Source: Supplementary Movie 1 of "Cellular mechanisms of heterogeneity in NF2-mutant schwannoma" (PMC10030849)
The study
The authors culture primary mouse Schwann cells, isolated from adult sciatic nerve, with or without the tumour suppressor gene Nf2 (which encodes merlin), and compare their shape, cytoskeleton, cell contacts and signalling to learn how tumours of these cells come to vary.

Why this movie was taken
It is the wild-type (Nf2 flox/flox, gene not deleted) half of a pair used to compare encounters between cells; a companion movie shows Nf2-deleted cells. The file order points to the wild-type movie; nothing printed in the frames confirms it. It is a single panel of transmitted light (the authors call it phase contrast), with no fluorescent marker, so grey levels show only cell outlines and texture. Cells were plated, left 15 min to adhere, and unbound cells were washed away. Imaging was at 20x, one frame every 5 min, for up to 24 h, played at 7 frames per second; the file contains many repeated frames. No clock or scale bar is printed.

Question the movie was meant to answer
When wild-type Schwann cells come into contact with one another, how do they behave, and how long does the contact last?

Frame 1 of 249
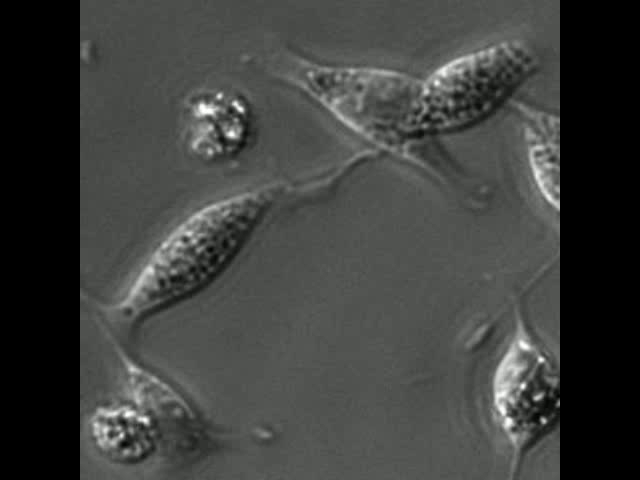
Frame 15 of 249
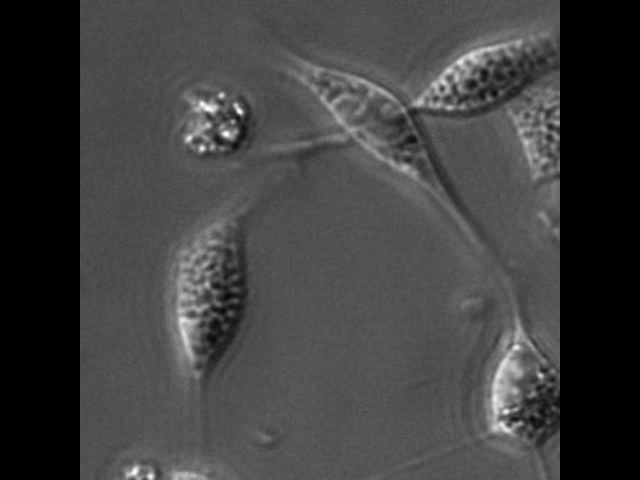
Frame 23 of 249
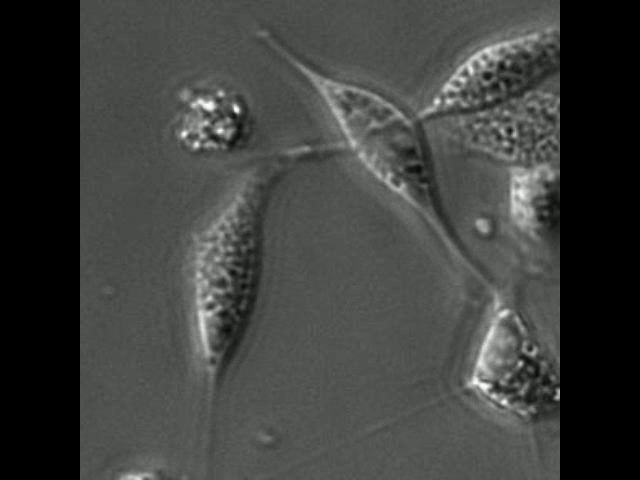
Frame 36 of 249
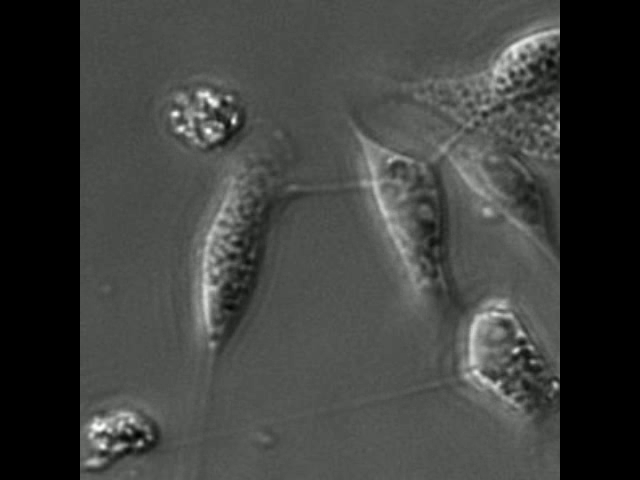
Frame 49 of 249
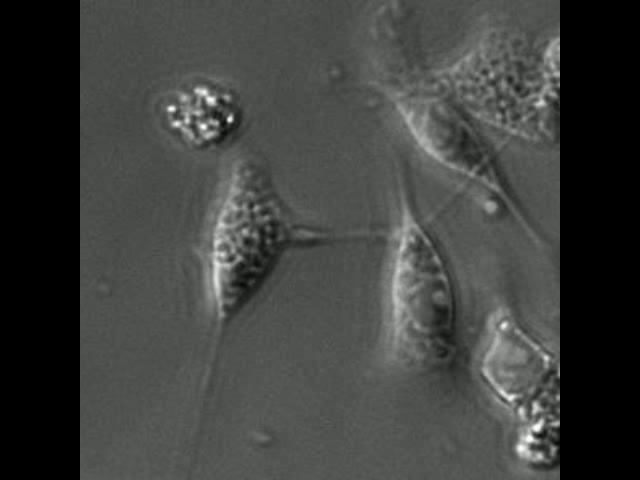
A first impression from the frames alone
A refractile body may pass from one cell to another along a fine strand several cell lengths long. Seen: a refractile body sits on the lower-left cell at frames 1-8 and leaves at the field's edge about frame 15. A similar body re-enters close to that place at 23-36. From about frame 15 a straight strand runs from the lower cell toward that region. At 36 the body lies close to the strand's end. By 43 the strand is gone and the body is on the lower cell, while that cell has barely moved. The notes describe the final snap but not this possible first owner. Inference: one cell may take adherent cargo, such as a dying cell or myelin debris, from another through a process or tether. Established: Schwann cells clear myelin and dead cells. The body leaves view between the two sightings, so its identity is not proven. Other loose bodies drift in this field, so chance collision is possible.

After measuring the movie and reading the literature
A Schwann cell may reel in cell debris
In one event in one movie, a debris-like body at the far end of a thin straight strand about two cell-lengths long was found, one five-minute image later, on the cell at the strand's other end with the strand gone; that it had first belonged to another cell is not proven.

What could not be shown comes first. This is one event in one of two movies; no image catches the body in transit; and the body is out of view for one image between its supposed first owner and its return. At frame 18 the strand points well below the body on that owner, so the handover is weakly supported.

Schwann cells clear debris, but how they take hold of large pieces at a distance is seldom watched. In this wild-type movie a lumpy refractile body, probably a dying cell or debris (inference), crosses the field and ends up on the lower-right cell.

The capture itself holds fairly well. The file contains 59 real images five minutes apart. A straight strand leaves a pointed corner of the right cell from frame 18. At frames 35 and 40 it reaches the body's edge with contrast about ten times the background spread, and among all directions round the body the strand's is the best both times, though at frame 35 no better than the score round a still control body. From frame 27 to 40 strand and body swing together. By the next image the body has moved about 355 px, within about a degree of the strand's direction, to the strand's root; strand and corner are gone. The stage did not shift. Another loose body moves at most 88 px per interval.

Against this, other loose bodies meet a cell's process in 3 of 9 scans and are not drawn in, and bodies come and go between images. Contact alone is not enough, and chance remains possible. That the strand pulled, how, and whether it belongs to the cell or the body are untested.

The claim of transfer from the lower-left cell rests on a similar look and nearly the same exit and entry point, against similar bodies in that corner later. I put it at 35-40%.

After landing the body stays refractile on the right cell to the end, so carrying is seen, not digestion. No repeat was found in the crowded Nf2-deleted movie.

The paper uses the movie only for contact inhibition; Fig. 2e shows before and after without comment, and Supplementary Fig. 2 adds nothing. The nearest paper opened shows protrusions retracting with beads that then stay on the surface; glial handover of dying cells is known in zebrafish retina. What is left as new is the Schwann cell, the size of the load, the length of the strand and the possible donor. It is a plausible single case of a known behaviour; faster, wider imaging with labelled membranes would settle it.

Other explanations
1. Chance drift and sticking (about 15%). For: a loose body shifts up to 88 px per interval, others enter and leave between images, and contact with a process does not by itself bring capture. Against: the jump is about four times the largest measured, in the strand's direction, ending at its root just as the strand goes.
2. The strand belongs to the body (a dying or rounded cell with a trailing fibre) and the body recoils or moves itself (about 15%, overlaps the main reading). For: elongated with a tail at frame 40. Against: it then sits passively on the cell. Cannot be separated in unlabelled images.
3. The body on the lower-left cell and the returning one are two bodies (about 35-40%). For: one acquisition unseen, other bodies in that corner, strand points below the body at frame 18. Against: similar look, nearly the same exit and entry point.
4. A tunnelling nanotube with cargo inside: unlikely; the body is far wider than the strand and sits at its end.
5. Stage shift, splice or display artefact: excluded by the steady spot and regular frame steps.

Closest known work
Nearest, opened: PMC6032007. Protrusions of transfected rat basophilic leukaemia cells touch beads, retract quickly, and leave the bead tethered on the surface, often not engulfed; it cites Kress 2007, 'filopodia act as phagocytic tentacles' (not opened). Same sequence. Left as new: a Schwann cell, a cell-sized natural body, a strand about two cell-lengths long, and a possible donor cell.
PMC10820749 (opened): in zebrafish retina Mueller glia extend processes to dying cells and these pass to microglia, perhaps pulled away. Same handover idea; different cells, labelled, in vivo.
PMC7642263 (opened): Schwann cells engulf necrotic bodies, imaged every 30 min; no strand capture in the passages read.
PMC6427835 (opened): microglia filopodia and lamellipodia extend, then retract and internalise myelin debris.
PMC9674339 (opened): zebrafish microglial branches engulf dying neurons; filopodia retract about 8 um/min.
PMC3522601 (opened): Schwann cell processes retract in migration; no cargo in passages read.
PMC8527836 (abstract only): microglia share alpha-synuclein through nanotubes; cargo inside, so different.

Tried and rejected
Early attachment to the body on its first cell: not claimed, the line passes well below it at frame 18. Tracing the body through frames 19-22: out of field. 'Any body touching a process is reeled in': rejected, 3 of 9 scans of other bodies found such contact without capture. Direction scan as sole proof: rejected for frame 35, where it does not exceed the still control body. Repeats in the main movie and Movie 2: none clear. Automatic tracking of the upper-left body: dropped, its grains split into changing pieces. Speeds in micrometres: not given, no printed scale.

